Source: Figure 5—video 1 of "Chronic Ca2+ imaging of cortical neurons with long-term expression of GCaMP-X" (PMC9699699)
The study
The authors compare the calcium indicator GCaMP with GCaMP-X, a version redesigned to avoid unwanted binding to the cell's calmodulin-binding proteins, in cultured mouse cortical neurons and in the cortex of living adult mice, over weeks to months of expression.

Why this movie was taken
It is part of the in vivo recordings of spontaneous activity (no whisker stimulus) long after virus injection. Neurons of an adult C57BL/6J mouse express GCaMP6m-XC, the cytosolic form (carries a nuclear export signal), from an AAV with the neuronal Syn promoter. It was filmed 11 weeks after injection, beyond the usual 3–8 week imaging window. Single grey-scale panel, brighter when calcium rises. Two-photon imaging through a cranial window, layer 2/3 of primary somatosensory (barrel) cortex, 150–250 µm under the pia. Field 300 × 300 µm (512 × 512 pixels), collected at 7.4 Hz, played at 6× speed; no clock or scale bar is visible in the frames supplied. A companion movie shows GCaMP6m.

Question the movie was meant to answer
What spontaneous calcium activity, if any, do these neurons show at this late time, and how is the indicator distributed within the cells?

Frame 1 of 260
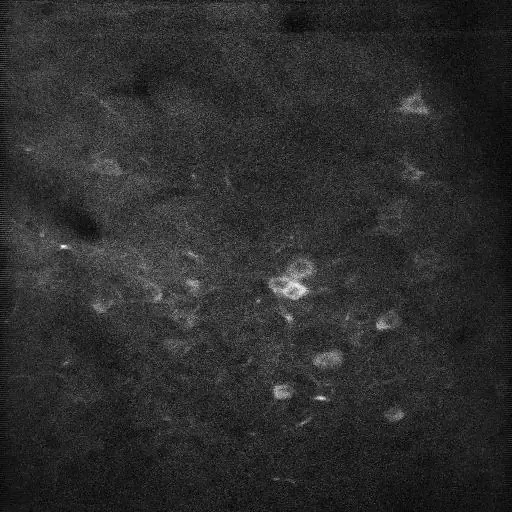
These are layer 2/3 neurons of barrel cortex in a living mouse, part of a network that normally fires sparsely even without whisker input. When such a neuron spikes, voltage-gated channels admit calcium, which pumps, exchangers and buffers then clear. GCaMP6m-XC reports that rise: calcium-loaded calmodulin in the sensor binds its partner peptide and the fluorescent protein brightens. Ordinary GCaMP's calmodulin can also engage the cell's own targets, such as L-type calcium channels, and over time disturb signalling; the X design shields it, and the export signal should keep it out of the nucleus. The test is whether neurons still show discrete, reversible transients after 11 weeks.

At this moment most of the population is dim, with a few brighter somata. In the tight central cluster, the sensor forms cytoplasmic rings around darker nuclei, as export predicts. A triangular soma elsewhere is probably a pyramidal neuron, and short bright segments are probably neurites crossing the optical plane. A few compact cells below the cluster look more evenly filled, which could mean nuclear sensor or simply a section missing the nucleus. Dark, elongated gaps are probably blood vessels. One frame cannot separate active calcium from high expression, so the brighter cells are not yet evidence of firing.

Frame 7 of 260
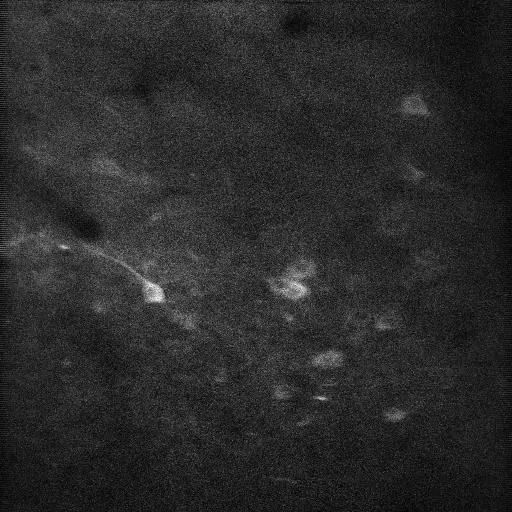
One neuron left of the central cluster has probably fired a brief burst, the first clear onset. Its soma was a dim outline, then brightened abruptly in the current frame, along with a long process running toward the dark vessel, probably a dendrite. Spikes would open voltage-gated calcium channels in the soma, and back-propagating spikes could carry the calcium rise into the dendrite. If every acquired frame is kept, most of the onset took about 0.14 s, fast enough for spike-driven entry and far too fast for changing expression. The sensor still leaves a slightly darker centre in this soma, consistent with nuclear exclusion. The cell just beyond it and the edge neuron beside the vessel brighten more weakly in the same sample, so a small local group may be recruited together.

Other cells are going the opposite way. The compact cell below the cluster loses more than half its signal, and the lower cluster cells and the triangular neuron dim smoothly, while the upper cluster and oval cells stay steadier. Gradual decay confined to some neighbours is what calcium clearance after earlier bursts would look like, so some of the brightness at the start was probably activity.

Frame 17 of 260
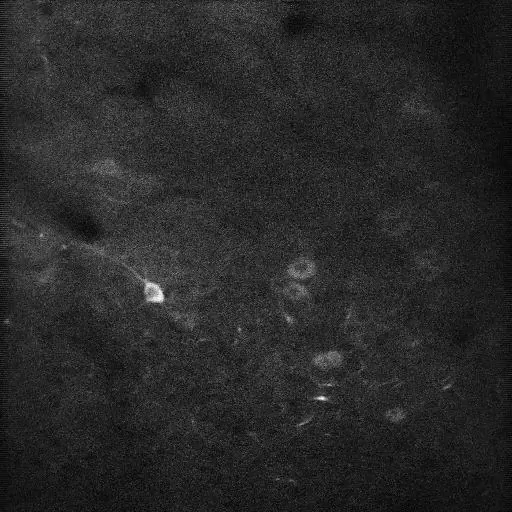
The neuron left of the central cluster is in the recovery phase of a spike-driven calcium transient. Its soma and long dendrite peaked about 0.4 s into this interval, with fine processes showing around the soma, as if calcium had risen through much of the proximal arbor. The dendrite has since lost most of its added signal while the soma has lost only about a quarter. Thin dendrites have more membrane per volume, so pumps and exchangers usually clear their calcium sooner, and GCaMP6m-XC's slow calcium release would prolong the somatic signal. Its darker centre still fits nuclear exclusion.

Its neighbour and the edge neuron beside the vessel, with branching processes, rose with it, peaked within about 0.4 s and have since largely cleared, so this first event involved a small group near the vessel.

The compact cell below the cluster, the lower cluster cells and the triangular neuron keep fading smoothly. The upper cluster cell keeps the same ring beside them, which argues against a large change of focus; these cells are probably clearing earlier calcium loads. Short neurites below the oval cell brighten meanwhile, perhaps active dendrites, though such thin structures are also the most sensitive to small focal shifts.

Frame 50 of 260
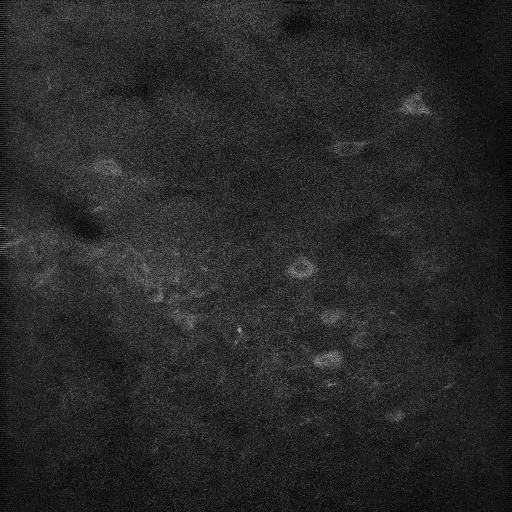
The neuron left of the central cluster has cleared its calcium load, completing the rise and fall expected of a spike-driven transient. Its dendrite faded before the soma, which sank to a faint outline within about 1.5–2 s (at 7.4 Hz), as pumps and exchangers removed calcium and GCaMP6m-XC released it. The outline then brightened again weakly for about a second, while its neighbour and the edge neuron beside the vessel made larger rises just before it, again within roughly 0.8 s of each other. The group near the vessel therefore fires together a second time, with cells contributing unequally.

Activity also appears elsewhere: a neuron below the neighbour and a soma just above the oval cell rise together early in the interval, the triangular neuron makes two rises, and a spindle-shaped cell near it lights up late. Each rises within about 0.3–0.7 s and fades more slowly, the usual shape of a calcium transient. The upper cluster cell holds its brightness and ring throughout. Somata are about 10 µm across and change little with shifts of a few microns (PMC7318612), so depth motion is a poor explanation. The spindle and upper cluster cells keep darker centres, consistent with nuclear exclusion.

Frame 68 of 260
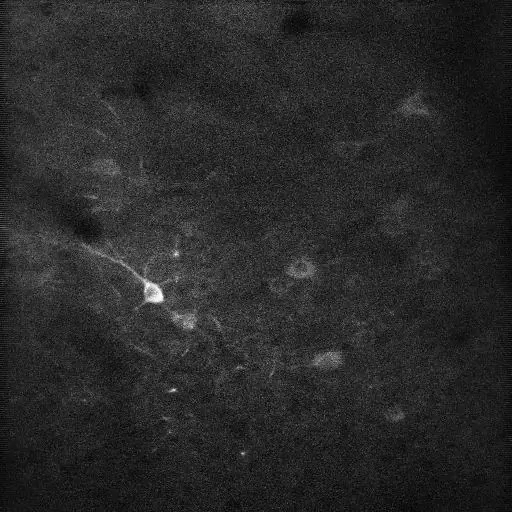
The neuron left of the central cluster is probably in a second strong calcium transient about 8 s after its first began, so it recovered from the earlier load and can fire again. Its soma was barely discernible, then brightened over about 0.6 s and was still climbing between the last samples. That suggests a burst whose spikes add calcium faster than it is cleared, plus the sensor's own rise time. The long dendrite toward the vessel and several short processes, probably basal dendrites, are now lit too. Its neighbour is also near a peak, and the edge neuron beside the vessel starts to brighten in the current frame, so the same local group is again recruited, slightly staggered.

About 1.4 s before this rise, another neuron, between the vessel and the upper cluster cell, lit up with its process and then faded, process before soma; the neuron below the neighbour also made a brief transient soon after it.

The triangular neuron peaked early and has since decayed smoothly, and the spindle cell has mostly cleared with a small second rise. Both are probably recovering from activity while the upper cluster cell's ring stays unchanged. The active cell's nucleus stays darker even now; because spikes usually raise nuclear calcium as well, this supports effective sensor exclusion.

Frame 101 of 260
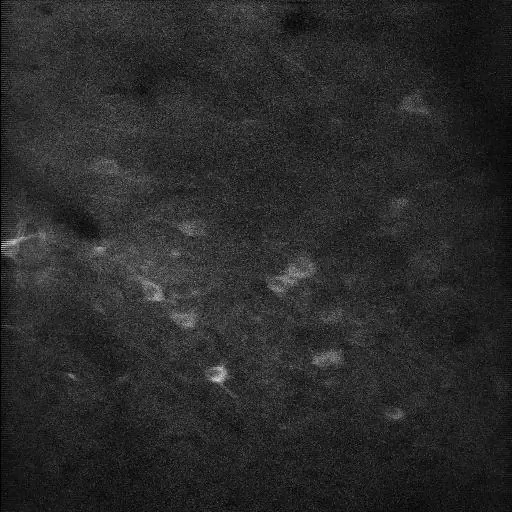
The local group near the vessel fires, recovers and fires again. The repeat-firing neuron stays bright for about a second, then clears: its long dendrite fades within about 1.5 s and its soma within about 3 s, repeating the dendrite-first decay. The edge neuron beside the vessel peaks just after it and also clears. At the end of the interval the edge neuron, the repeat-firing neuron and its neighbour all rise again within about 0.4 s, the middle one only weakly, and a small neuron below them with a thin process goes from undetectable to bright within one sample (about 0.14 s). This is shared recruitment rather than turn-taking.

In between, the neuron between the vessel and the upper cluster cell lit up with its process in under a second, then declined over about 2 s. It is the same cell that flashed earlier, so it too recovers and responds again.

Across the cluster, the two lower cells and the triangular neuron made their own rises and decays, and the left lower cell rose a second time. The upper cluster cell keeps an unchanged ring beside them, so these are probably transients rather than refocusing. The small active neuron and the lower cluster cells show dark centres, extending the evidence for nuclear exclusion.

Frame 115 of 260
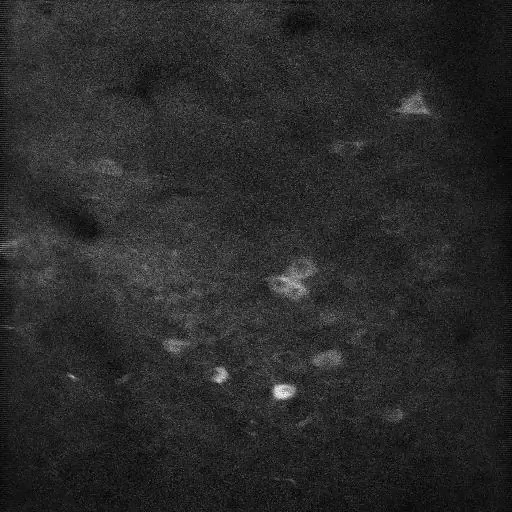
Activity spreads through two further groups. First, within about 0.6 s of the group near the vessel, the spindle-shaped cell, the lower cluster cells, the triangular neuron and the soma above the oval cell all rise together. Later a compact cell below the central cluster goes from undetectable to very bright in about 0.5 s, probably a burst loading its soma with calcium, and the neuron below the repeat-firing neuron's neighbour rises in the same samples. Shared input could recruit such sets, but the frames do not show its source.

The oval cell beside the bursting neuron and the upper cluster cell touching its rising neighbours hardly change, so a depth shift is an unlikely cause.

The small neuron that fired just before peaks early, then declines unevenly; a dip coincides with a brief sideways movement of the tissue, so its rebound need not mean more spikes. Its process faded while the soma stayed bright, as in earlier transients. The edge neuron beside the vessel clears most of its signal within roughly a second, and the repeat-firing neuron's weak transient ends.

The lower cluster cells brighten as rings around dark nuclei, and the spindle cell also keeps a dark centre, adding to the case for nuclear exclusion; the compact cell shows only a slightly darker one.

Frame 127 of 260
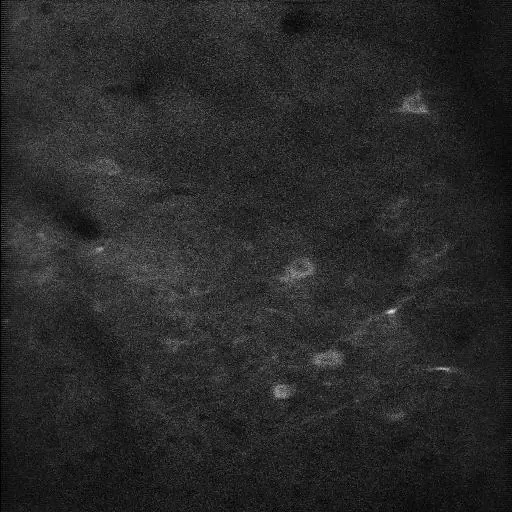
The compact neuron below the central cluster is probably clearing the calcium from its burst. It stays near its peak for about 0.3 s, then declines smoothly over the next 1.3 s without yet vanishing, as expected when extrusion, buffering and slow calcium release from GCaMP6m-XC overlap. Its oval neighbour stays almost steady, so the fall is hard to blame on motion. The small neuron beside it shrinks to a faint crescent and is nearly gone within about 1 s, ending its own transient without a further rebound, and the neuron that rose with the compact cell fades alongside it. The lower cluster cells also fade, while the triangular neuron rises once more and then decays slowly.

In the last 0.6 s, long thin neurites appear beyond the oval cell, one with a spot that brightens several-fold. Back-propagating spikes or local input could load a dendrite this way. No soma belonging to them is visible, and such thin structures can respond to very small focal shifts, so a dendritic calcium rise is likely but not proven; the nearby somata and the upper cluster ring do not change as a focal shift large enough to move cells would require. The upper cluster cell retains its ring, consistent with nuclear exclusion.

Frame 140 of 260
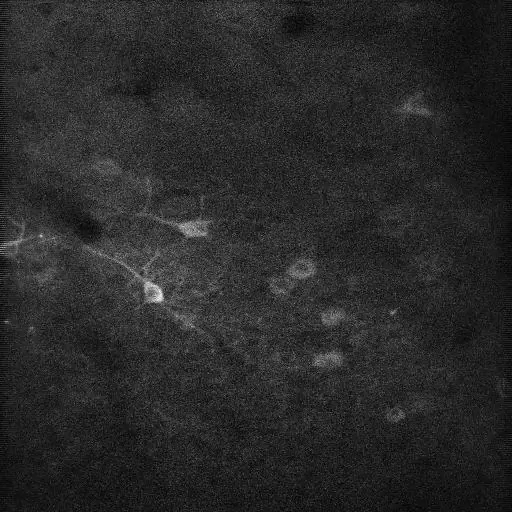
Five neurons brighten almost together: the repeat-firing neuron and its neighbour, the one between the vessel and the upper cluster cell, the edge neuron beside the vessel, and the soma just above the oval cell. Their somata or processes appear within about 0.3 s, probably as near-coincident spike bursts load them with calcium, so small groups are co-active. Most belong to the group that has fired together before, now joined by a neuron that had previously fired apart from it. Shared input or a change in arousal could recruit them, but the frames cannot show which. The upper cluster and oval cells stay steady, so this is not population-wide.

The triangular neuron simply continues a slow decay through this moment, without a step, and the tissue shows no sideways jump at the onset, so there is little sign that refocusing created the synchrony. The repeat-firing neuron keeps a dark nucleus inside a bright ring, again fitting nuclear exclusion.

Before this, the compact neuron finished its recovery within about 0.8 s. The neurites beyond the oval cell faded over about a second, as a dendritic calcium load would, while the left lower cluster cell made a small new rise.

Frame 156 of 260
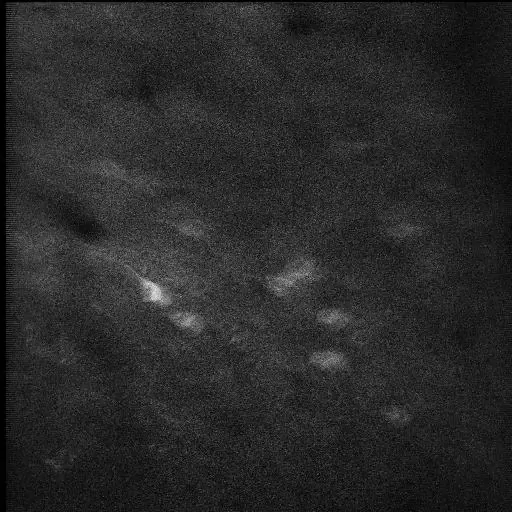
The five-neuron coincidence breaks up as the repeat-firing neuron probably fires again on top of an unfinished transient. Its soma dims slightly over about 0.5 s, then brightens sharply within about 0.4 s and peaks about 0.5 s later, with its long dendrite, as expected if new spikes add calcium before the earlier load is cleared. Meanwhile the neuron between the vessel and the upper cluster cell declines steadily over about 2 s, its process fading first, so refocusing hardly explains the opposite changes. The edge neuron loses most of its signal within 0.4 s.

The neuron below the repeat-firing neuron's neighbour makes a transient of its own early on. The neighbour, a lower cluster cell, the soma above the oval cell and the spindle cell then rise around the second burst, while the triangular neuron goes on decaying. With the upper cluster cell unchanged until the final samples, these look like further calcium transients.

Near its peak the repeat-firing neuron still has a darker nucleus. In the current frame, sideways tissue motion smears all the cells, so its filled soma and the upper cluster cell's lost ring are not evidence of nuclear entry, nor is the latest dimming clean calcium clearance.

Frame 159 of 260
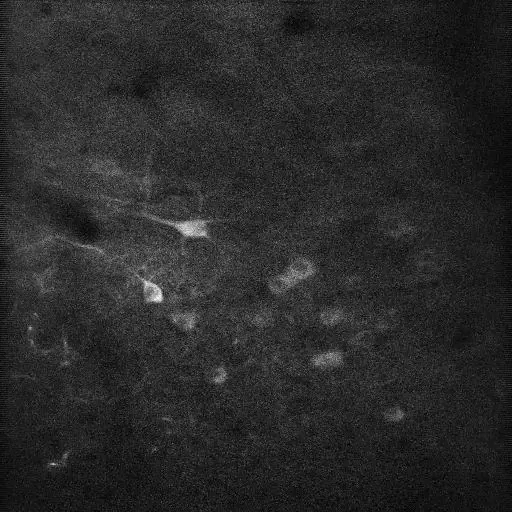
The neuron between the vessel and the upper cluster cell is firing again, about 2.5 s after its last onset and before that load had fully cleared. Its soma climbs in steps over about 0.4 s from roughly a third of its earlier peak to above that peak, the process toward the vessel lights up with it, and finer neurites, probably dendrites, are visible by the current frame, as if spikes are loading soma and dendrites together. The small neuron below the repeat-firing neuron appears within one sample and already begins to dim, probably a brief transient of its own. The tissue is also settling after its sideways movement, which sharpens outlines generally, and neurites near the edge brighten too. The oval and central cluster cells change little in brightness, so refocusing is unlikely to be the main cause of either rise.

The repeat-firing neuron remains calcium-loaded, so the two overlap again. Its dark nucleus and the upper cluster cell's ring have returned within about 0.3–0.4 s, confirming that their loss was smearing. The newly active soma looks nearly filled in these few samples, which could mean some nuclear sensor or a section that largely misses the nucleus.

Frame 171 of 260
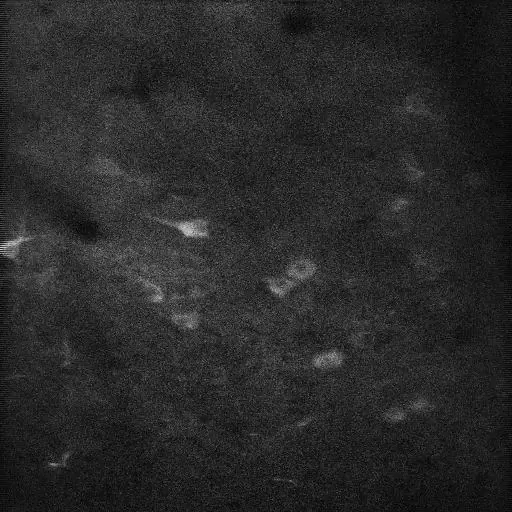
The two overlapping neurons begin clearing calcium, then the group near the vessel fires again. The neuron between the vessel and the upper cluster cell peaks about 0.4 s into this interval, with its finer dendrites at their clearest. These dendrites then vanish within roughly 0.5 s, while the soma only dims gradually, again consistent with faster clearance in thin processes. The repeat-firing neuron loses more than half its signal and the small neuron below fades out.

The edge neuron beside the vessel then goes from barely detectable to bright within about 0.4 s, processes included. The repeat-firing neuron shows a small rebound and its neighbour a larger one in the same half second, so the familiar trio is recruited together again, unequally. A rapid spike-driven calcium load fits this best. A sideways tissue shift precedes it by about a sample, which may hint at movement or arousal but does not refocus the field: the upper cluster cell's ring and the oval cell are unchanged.

The triangular neuron rises modestly, as do a few small somata on the far side, probably weak transients. The upper cluster cell keeps its dark nucleus, and near its peak the active soma beside the vessel shows a dimmer patch off centre, so it is probably not nucleus-filled.

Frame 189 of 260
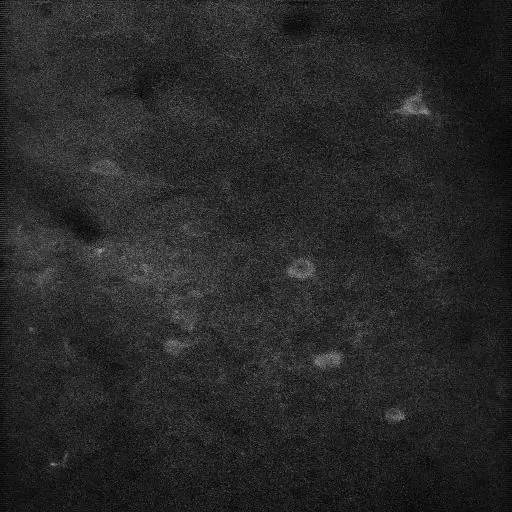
The edge neuron beside the vessel and the neuron between the vessel and the upper cluster cell are clearing calcium after their bursts. The edge neuron fades almost completely within about 1.2 s. The other loses its process first, while its soma sinks smoothly over the full 2.4 s to a trace, as expected when extrusion and slow calcium release by GCaMP6m-XC follow the end of firing.

The neuron below the repeat-firing neuron's neighbour, active several times before, brightens from nothing within about 0.4 s and then starts to dim, a typical transient. The triangular neuron makes a small rise, decays, then makes a sharper one peaking near the end, so it too is probably firing; a dip between two rises is what overlapping transients give. A lower cluster cell meanwhile fades out. The upper cluster cell touching it does not change in brightness or ring size, and a focal shift able to remove a whole soma should alter its neighbour, so fading of calcium is the better reading.

The triangular neuron's dark nucleus, like the upper cluster cell's, still supports sensor exclusion.

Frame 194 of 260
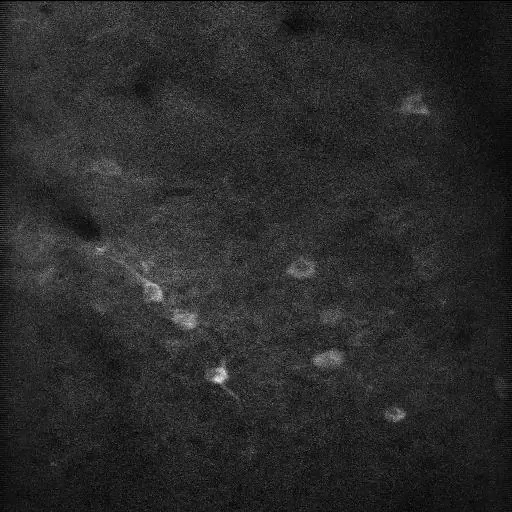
Three neurons strung out between the vessel and the oval cell become co-active within about half a second: the repeat-firing neuron nearest the vessel, its neighbour in the middle, and the small neuron nearer the oval cell. The middle one builds gradually over about 0.7 s. The small neuron appears with its thin process within one sample (about 0.14 s) and keeps brightening. The repeat-firing neuron follows, its long process filling alongside its soma. Bursts of back-propagating spikes could load soma and dendrite together like this. All three have been recruited together before, but this time the edge neuron beside the vessel stays dark, so membership of the group varies.

The soma above the oval cell also begins to rise. The neuron below the middle cell and the triangular neuron are decaying smoothly from their earlier transients, and the upper cluster cell's ring is unchanged, so the synchrony is probably real and not a product of refocusing. Slight sideways movement begins around now; a brief arousal or movement could both shift the brain and recruit these cells, but the frames cannot show this.

The repeat-firing soma has a darker centre inside a bright rim, consistent with nuclear exclusion; the small neuron also shows a darker patch to one side.

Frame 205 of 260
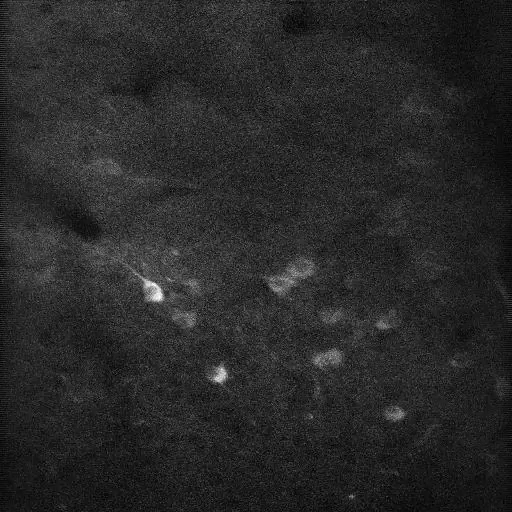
The repeat-firing neuron, nearest the vessel, completes another spike burst and starts to clear its calcium. Its soma and long process brighten strongly within about 0.3 s, and short processes, probably basal dendrites, are also lit during a peak lasting roughly 0.8 s. The long process then fades while the soma stays bright, and the small neuron near the oval cell likewise loses its thin process first. The middle neuron dims more slowly, so the three separate as they recover.

The wave of activity widens as they peak. The soma above the oval cell joins within a few samples, the left lower cluster cell brightens beside the upper one, and small somata beyond the oval cell light up in turn. Each rises within about 0.5 s. The triangular neuron keeps decaying from its earlier transient, and the upper cluster cell's ring is unaltered, so these are probably recruited cells. The tissue moves sideways by about a micron during this period, which could accompany a movement or arousal, but gives no sign of a large depth shift.

The repeat-firing neuron looked fuller at its peak but now shows a dark centre again. Bright cytoplasm above or below the nucleus could explain that, though a little nuclear sensor cannot be excluded. Both adjoining cluster cells show darker centres.

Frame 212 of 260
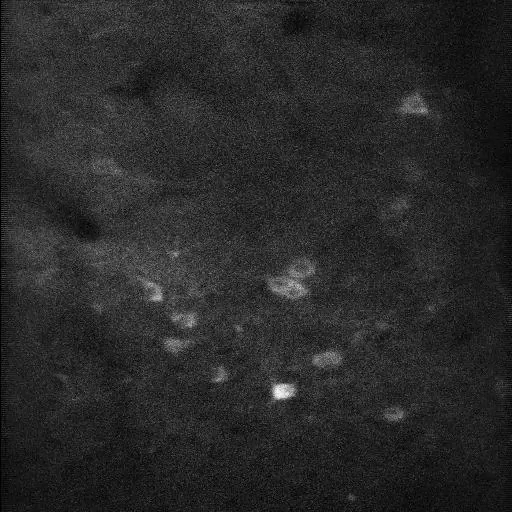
The compact neuron beside the oval cell fires a burst as the repeat-firing neuron and the small neuron clear their calcium. Undetectable one sample earlier, its soma appears within about 0.14 s, becomes very bright over the next 0.3 s and stays bright, with a short process briefly visible. Its position matches the compact cell that burst earlier, so it is another repeat firer. The neuron below the repeat-firing neuron's neighbour rises in the same samples, peaks quickly and then begins to decline, just as it did during the compact cell's earlier burst; the two seem to share input. A lower cluster cell and the triangular neuron also rise within the next half second, while the oval and upper cluster cells change little, so a second set of co-active cells follows the first.

The repeat-firing and small neurons dim over about 1 s, the former losing most of its long process before its soma, and the small somata beyond the oval cell fade as well.

The clearing neuron and the cluster cells show dark nuclei, supporting exclusion. The bursting soma looks fuller, with only a hint of a darker area to one side, so it is inconclusive.

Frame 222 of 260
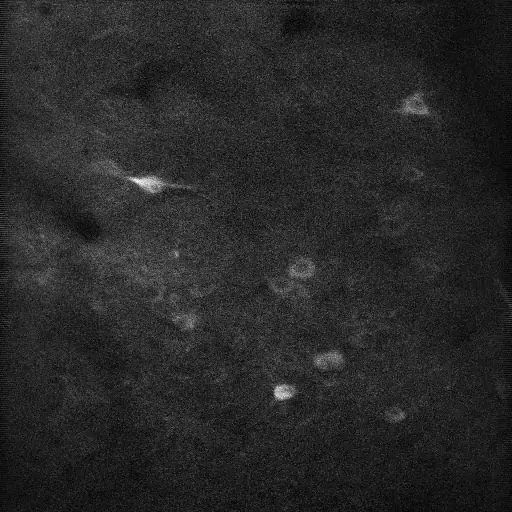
Firing probably passes to a spindle-shaped neuron beyond the vessel, as several earlier-active cells clear their calcium. A faint trace precedes a jump in its soma within about 0.3 s. The signal peaks about 0.3 s later and has only begun to ease. A stout process and a thinner one at opposite poles brighten with the soma, as if back-propagating spikes loaded its dendrites. The triangular neuron, near its own peak, and the upper cluster cell stay largely steady during this rise, which favours spike-driven entry over refocusing.

The bursting compact neuron dims slowly over about 1.4 s but remains calcium-loaded. The repeat-firing neuron and the small neuron fade from view within about 1 s. The neuron that rose with the compact cell also sinks, and sooner than it, as does the lower cluster cell; the upper one keeps its ring, so these losses look like ordinary calcium clearance at different rates.

As it dims, the compact neuron shows a slightly darker centre, and the new soma has a small darker spot; both fit nuclear exclusion, though weakly. The oval cell looks two-lobed, so it may be two adjoining somata.

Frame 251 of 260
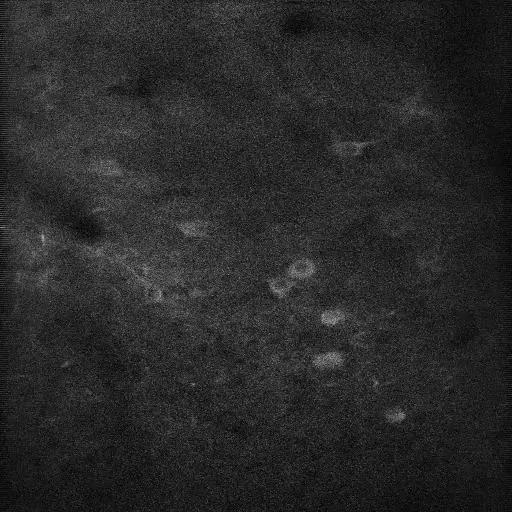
The network falls nearly quiet as the last two active neurons clear their calcium. The spindle-shaped neuron beyond the vessel loses its thin process first, then its soma sinks to a trace over about 2 s. The compact neuron beside the oval cell declines slowly for about 0.7 s, then fades to baseline over a further 2 s. The triangular neuron fades slowly too, while the upper cluster and oval cells stay steady, so calcium extrusion and sensor release fit well.

Activity then restarts. The neuron between the vessel and the upper cluster cell, active several times before, rises again within about 0.3 s; its process soon fades while its soma dims over about a second. The triangular neuron and a lower cluster cell make small rises at about the same time. In the last half second a soma above the oval cell brightens strongly, the other spindle-shaped cell appears within two samples, and the repeat-firing neuron's outline begins to return. The tissue has not yet shifted sideways and the upper cluster cell's ring is unchanged, so a new round of firing is more likely than refocusing.

The cluster rings and a small ring-shaped cell beyond the oval cell keep dark centres, consistent with nuclear exclusion.

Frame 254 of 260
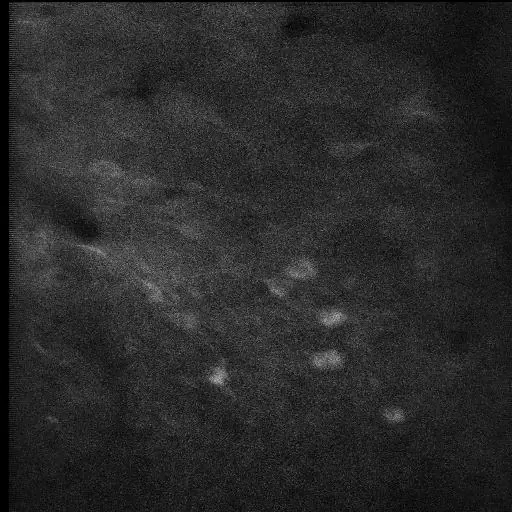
The small neuron on the vessel side of the oval cell fires again as the brain shifts sideways. Its soma is undetectable one sample (about 0.14 s) before it appears, then brightens a little more with short processes, as expected if spikes load soma and proximal dendrites together. It is the cell that has burst here before, each time rising from a dark baseline, so renewed firing fits better than drift into focus.

The tissue is clearly moving: the realigned image has an empty edge of about 5 µm, and cells are smeared. Even so, the long process beside the vessel and the two blurred somata along its course are the repeat-firing neuron with its dendrite and its neighbour, which rise weakly together. The first of these began before the shift, so this is probably a weak response of the usual local group. The other spindle cell and the neuron between vessel and cluster are fading from their transients. Movement or arousal may have both displaced the brain and recruited the group, but nothing here measures either.

The upper cluster cell's ring blurs and small outlines are lost with this motion, so neither shows nuclear entry. The newly bright soma looks filled under these conditions and cannot be judged.

